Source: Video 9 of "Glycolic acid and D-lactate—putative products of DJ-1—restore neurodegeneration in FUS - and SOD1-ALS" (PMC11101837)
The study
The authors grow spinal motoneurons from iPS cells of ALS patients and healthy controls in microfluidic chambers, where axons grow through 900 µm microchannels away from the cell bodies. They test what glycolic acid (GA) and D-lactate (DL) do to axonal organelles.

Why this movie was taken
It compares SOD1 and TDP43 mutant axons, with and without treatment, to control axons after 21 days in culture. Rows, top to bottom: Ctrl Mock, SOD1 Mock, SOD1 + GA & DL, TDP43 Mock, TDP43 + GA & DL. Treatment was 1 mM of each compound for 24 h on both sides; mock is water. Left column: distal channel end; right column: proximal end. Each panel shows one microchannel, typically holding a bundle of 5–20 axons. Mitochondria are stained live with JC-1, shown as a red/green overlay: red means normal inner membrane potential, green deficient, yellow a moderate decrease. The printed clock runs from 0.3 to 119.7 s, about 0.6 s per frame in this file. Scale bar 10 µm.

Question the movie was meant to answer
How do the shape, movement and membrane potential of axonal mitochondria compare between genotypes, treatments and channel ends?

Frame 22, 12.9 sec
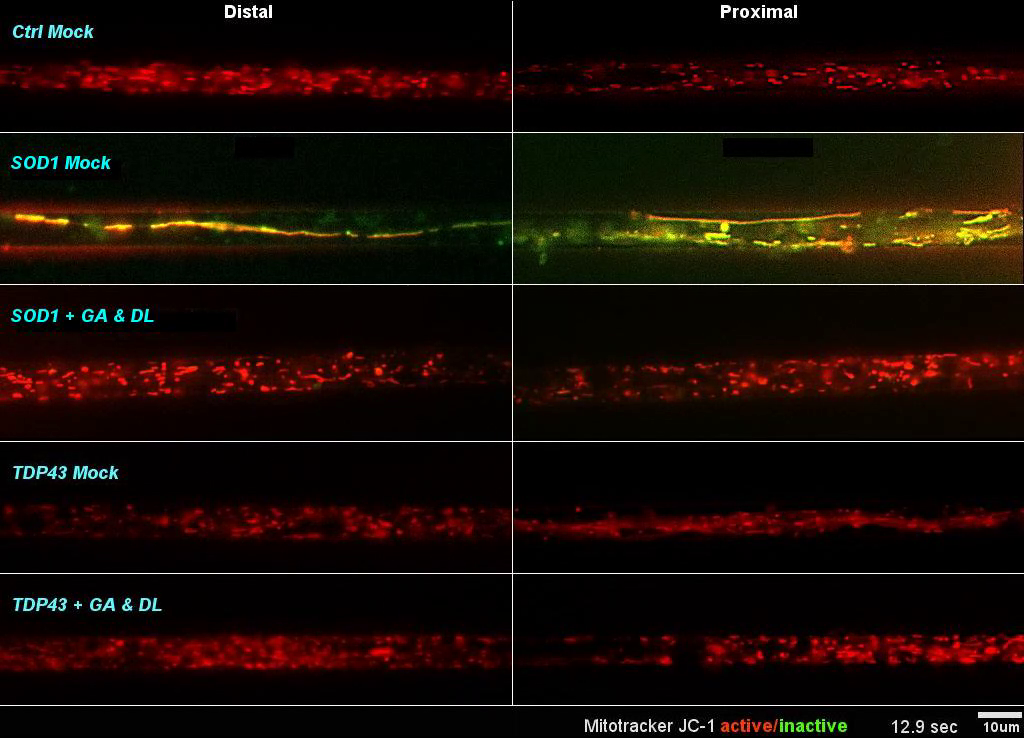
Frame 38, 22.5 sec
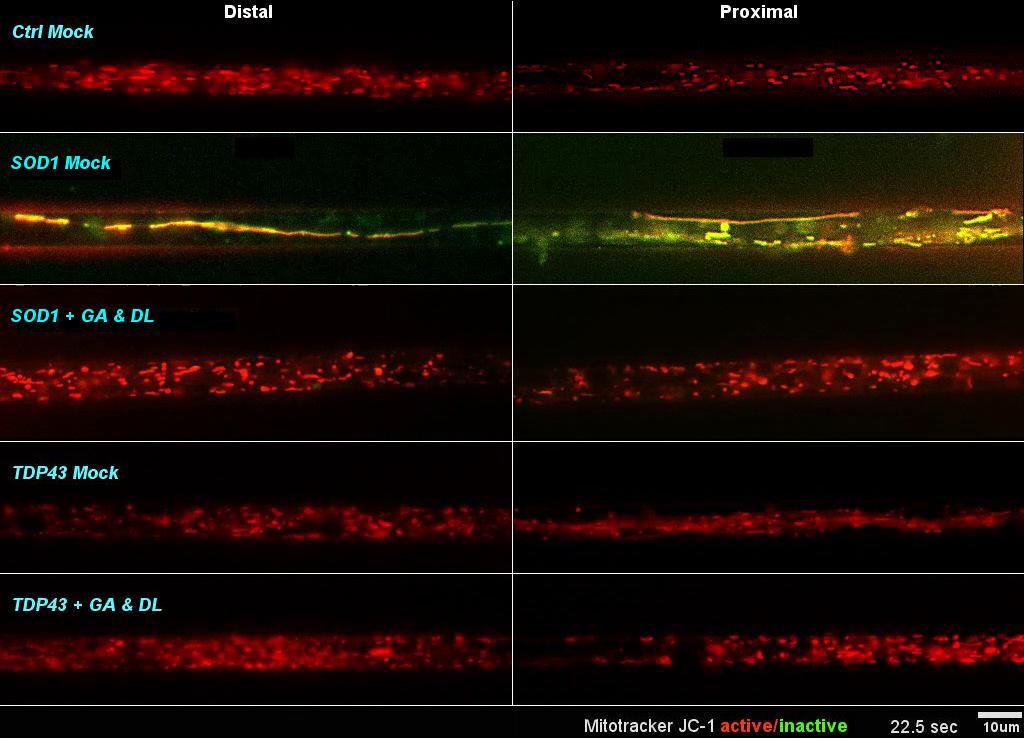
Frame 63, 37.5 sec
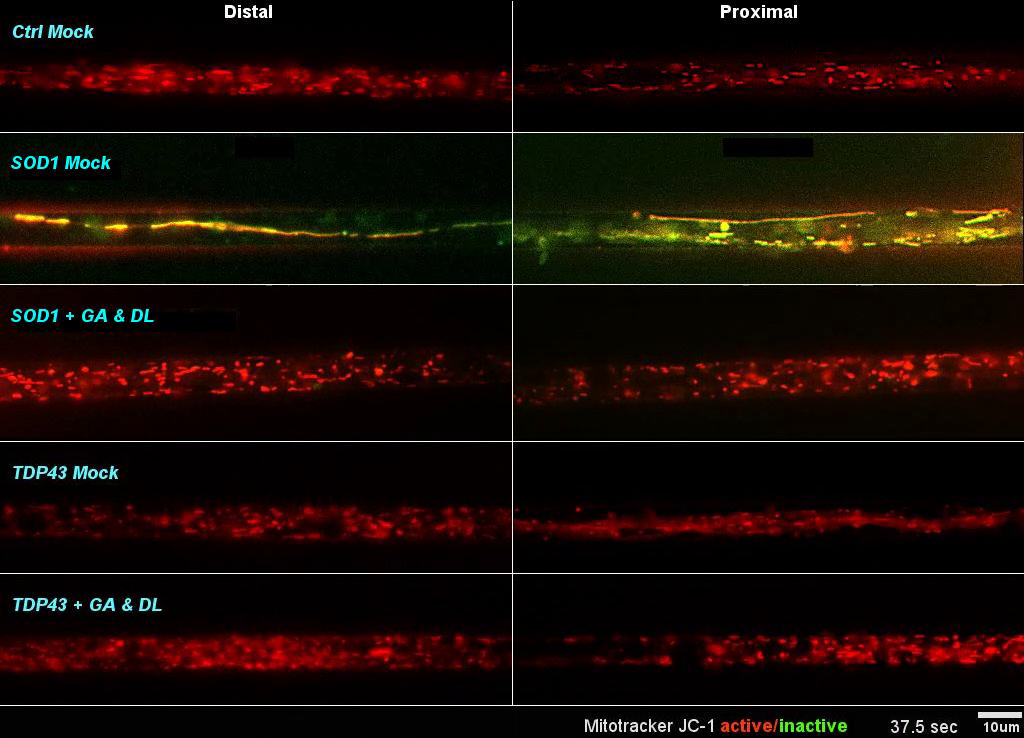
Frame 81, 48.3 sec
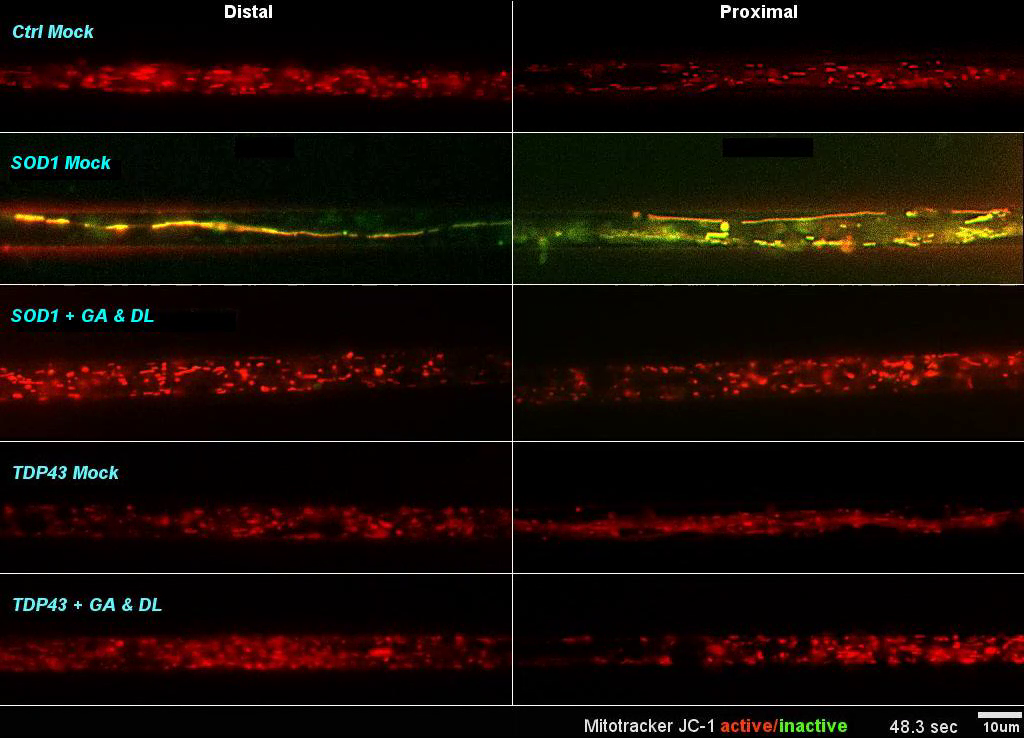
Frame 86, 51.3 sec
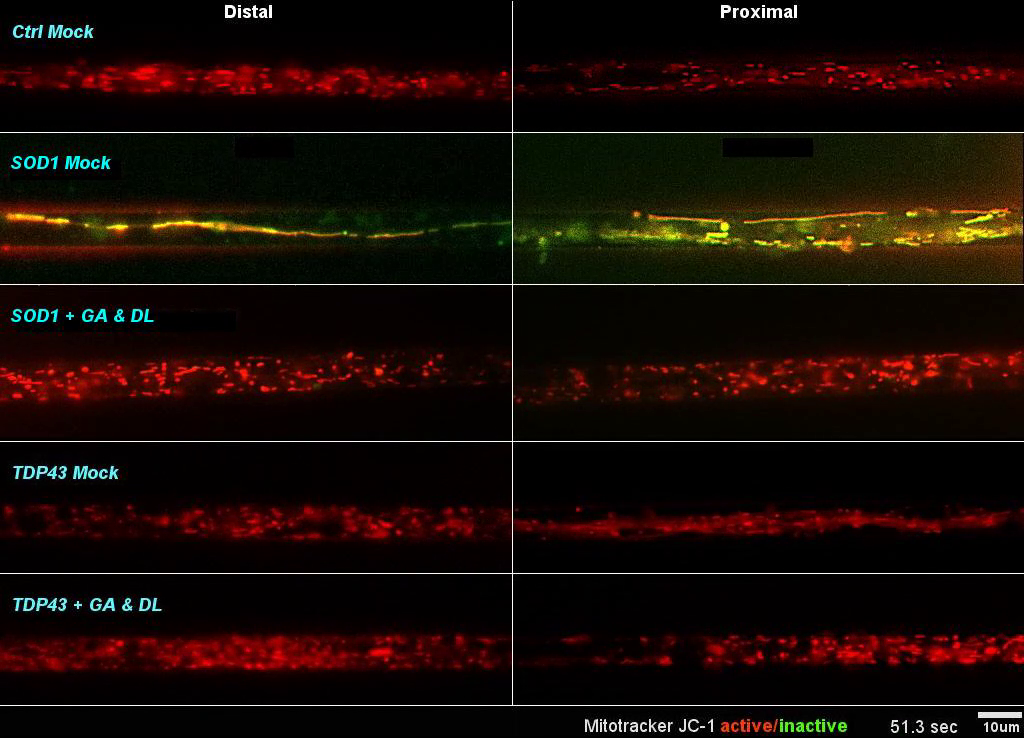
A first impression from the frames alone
A long mitochondrial strand is stretched, then parts under apparent motor tension, and only one piece moves. Seen: the leading end advances nearly 4 µm from about 26 s while the trailing end follows by less than 1 µm, so the strand grows from about 49 to 52 µm. A gap opens at about 42-43 s and persists to the end. The rear piece (about 17 µm) stays put and the front piece (about 32 µm) creeps on. Known: pulling on mitochondria can trigger Drp1-dependent fission in cell lines (PMC10998583). Inference: motors pull one part against a docked part, so tension, rather than a signal of damage, sets when and where it divides. In axons full of anchored, overlong mitochondria this could be a slow way to make transportable pieces. An end-to-end chain coming apart, two overlapping organelles sliding apart, or a link thinned below detection would look the same.

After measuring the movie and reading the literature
Overlong nerve-fibre mitochondrion lengthens, then parts
In a single event seen in one axon bundle grown from cells of an ALS patient with a SOD1 mutation, a roughly 50-micrometre mitochondrial thread lengthened by about 3 micrometres, its tip paused for about six seconds, and the thread parted within about four frames, after which the front piece travelled on while the rear piece stayed and shortened slightly.

This is one event, and its cause is untested. Nothing in the file can show whether the thread was a single organelle, whether fission proteins acted, or whether motors pulled. The one comparison the movie allows goes against tension being necessary: of two clear partings noticed in the SOD1 Mock panels, only one followed a stretch. The other, a thick distal rod, parted around frames 20-24 with its outer ends fixed.

The event itself is real. At the proximal end a mitochondrial thread about 48-49 µm long lies along the upper side of the bundle. Its right-hand tip first shortens a little, then from about frame 43 runs 3.5 µm to the right while the left end hardly moves, so the thread reaches about 51.3 µm. Part of that growth recovers the earlier shortening; the net gain is about 5%. The tip then pauses for some six seconds. A gap opens in frames 70-73 beside a bright round body. The tip advances another 2.1 µm in about four seconds, the new trailing edge follows at once and finally travels about 9 µm, and the rear piece stays, shortening by about 1 µm from its free end.

That sequence fits a thread carrying load, because the contact held while the tip advanced. Several measurements temper it. The tip paused at least three other times with no break. The rear end drifted similarly earlier. The neck dimmed and recovered before failing. Thinning could not be separated from general dimming. Drift is too small to matter, and signal beside the break does not halve as two long overlapping organelles would require. A chain of adhering organelles remains possible: a distal thread looks segmented.

The paper does not report it. Figure 5 and Figure S1 plot elongation, movement and potential, and the SOD1 mitochondria are shown as a first frame or stills. None of four other movies opened has an SOD1 mitochondrial panel, so repetition is untested.

The nearest opened paper, on chick sensory axons, already has axonal fission followed by transport with ends contracting apart, though on stalled mitochondria. Pulled tubules dividing is established in cell lines. What is left as new is one lengthening run before a parting, in one very long thread of a SOD1 axon. Counting such events in the authors' full-rate recordings, with matrix photoactivation and DRP1 labelling, would decide whether it matters.

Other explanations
1) Ordinary fission set by something else (ER, a contact, the adjacent round body), followed by transport. For: 80% of axonal fissions were followed by transport in PMC6887118; the break lies beside a bright round body present throughout; the distal rod parts without stretch; tip pauses are frequent. Against: lengthening comes first here. Likelihood 0.3; it can coexist with load.
2) End-to-end chain of adhering organelles coming apart. For: a distal thread in the same movie looks segmented, with small bodies moving along it and gaps appearing; no continuity test. Against: the junction held through the lengthening. Likelihood 0.2. This differs from fission but also allows load.
3) Two overlapping organelles sliding apart. Predicts a halving over up to about 15 px. Seen: 180-205 px red 622, 607, 624-631 before, during, after; 218-226 px 583 then 547. An overlap below about 1 µm by the saturated body is not excluded. Likelihood 0.05.
4) Front piece lengthening by itself, with no rear anchor under load. Texture tracking could not test it. Likelihood 0.1.
5) Bridge below detection persisting after frame 73: 0.05.
6) Drift, focus or splicing: under 0.03.
Likelihoods overlap and do not sum to one.

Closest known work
NEAREST: PMC6887118 (opened; eLife 2019, chick sensory axons): live axonal fission, 80% followed by transport, with an example of the new ends contracting away from each other. Same: parting, one piece leaves, ends withdraw. Differs: fission was on stalled mitochondria and no moving mitochondrion was seen dividing. LEFT AS NEW: one lengthening run before the parting, on a 50 µm thread in a human SOD1 axon.
PMC10998583 (opened; PNAS 2024): kinesin recruited by light pulls tubules that then divide, needing DRP1/MFF and with ER wrapping; COS-7/U2OS cells, no axon in the passages read.
PMC8997900 (opened): same field; super-elongated mitochondria in SOD1 motor neurons; no stretch-split event in the passages read.
PMC5836020 (opened): review of division morphology; nothing closer in the passages read.
PMC5679753 (abstract only): mechanical force triggers fission. PMC11617631 (abstract only): fission of double-membrane tubes under tension.

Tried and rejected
First crop missed the strand. Texture tracking for stretch versus sliding: stripes stay fixed in space even when the piece moves, so uninformative. Mass conservation: dimming overlaps that of reference objects. Rear-end shift as proof of transmitted tension: about 0.2 µm, but similar drift earlier. Tip pause as a signature of load: weakened by other pauses without a break. Pre-existing offset junction: undecided. Distal outer-edge script failed in a check and was repeated in a check. I made no blind count of partings and did no kymograph search of the other movies.

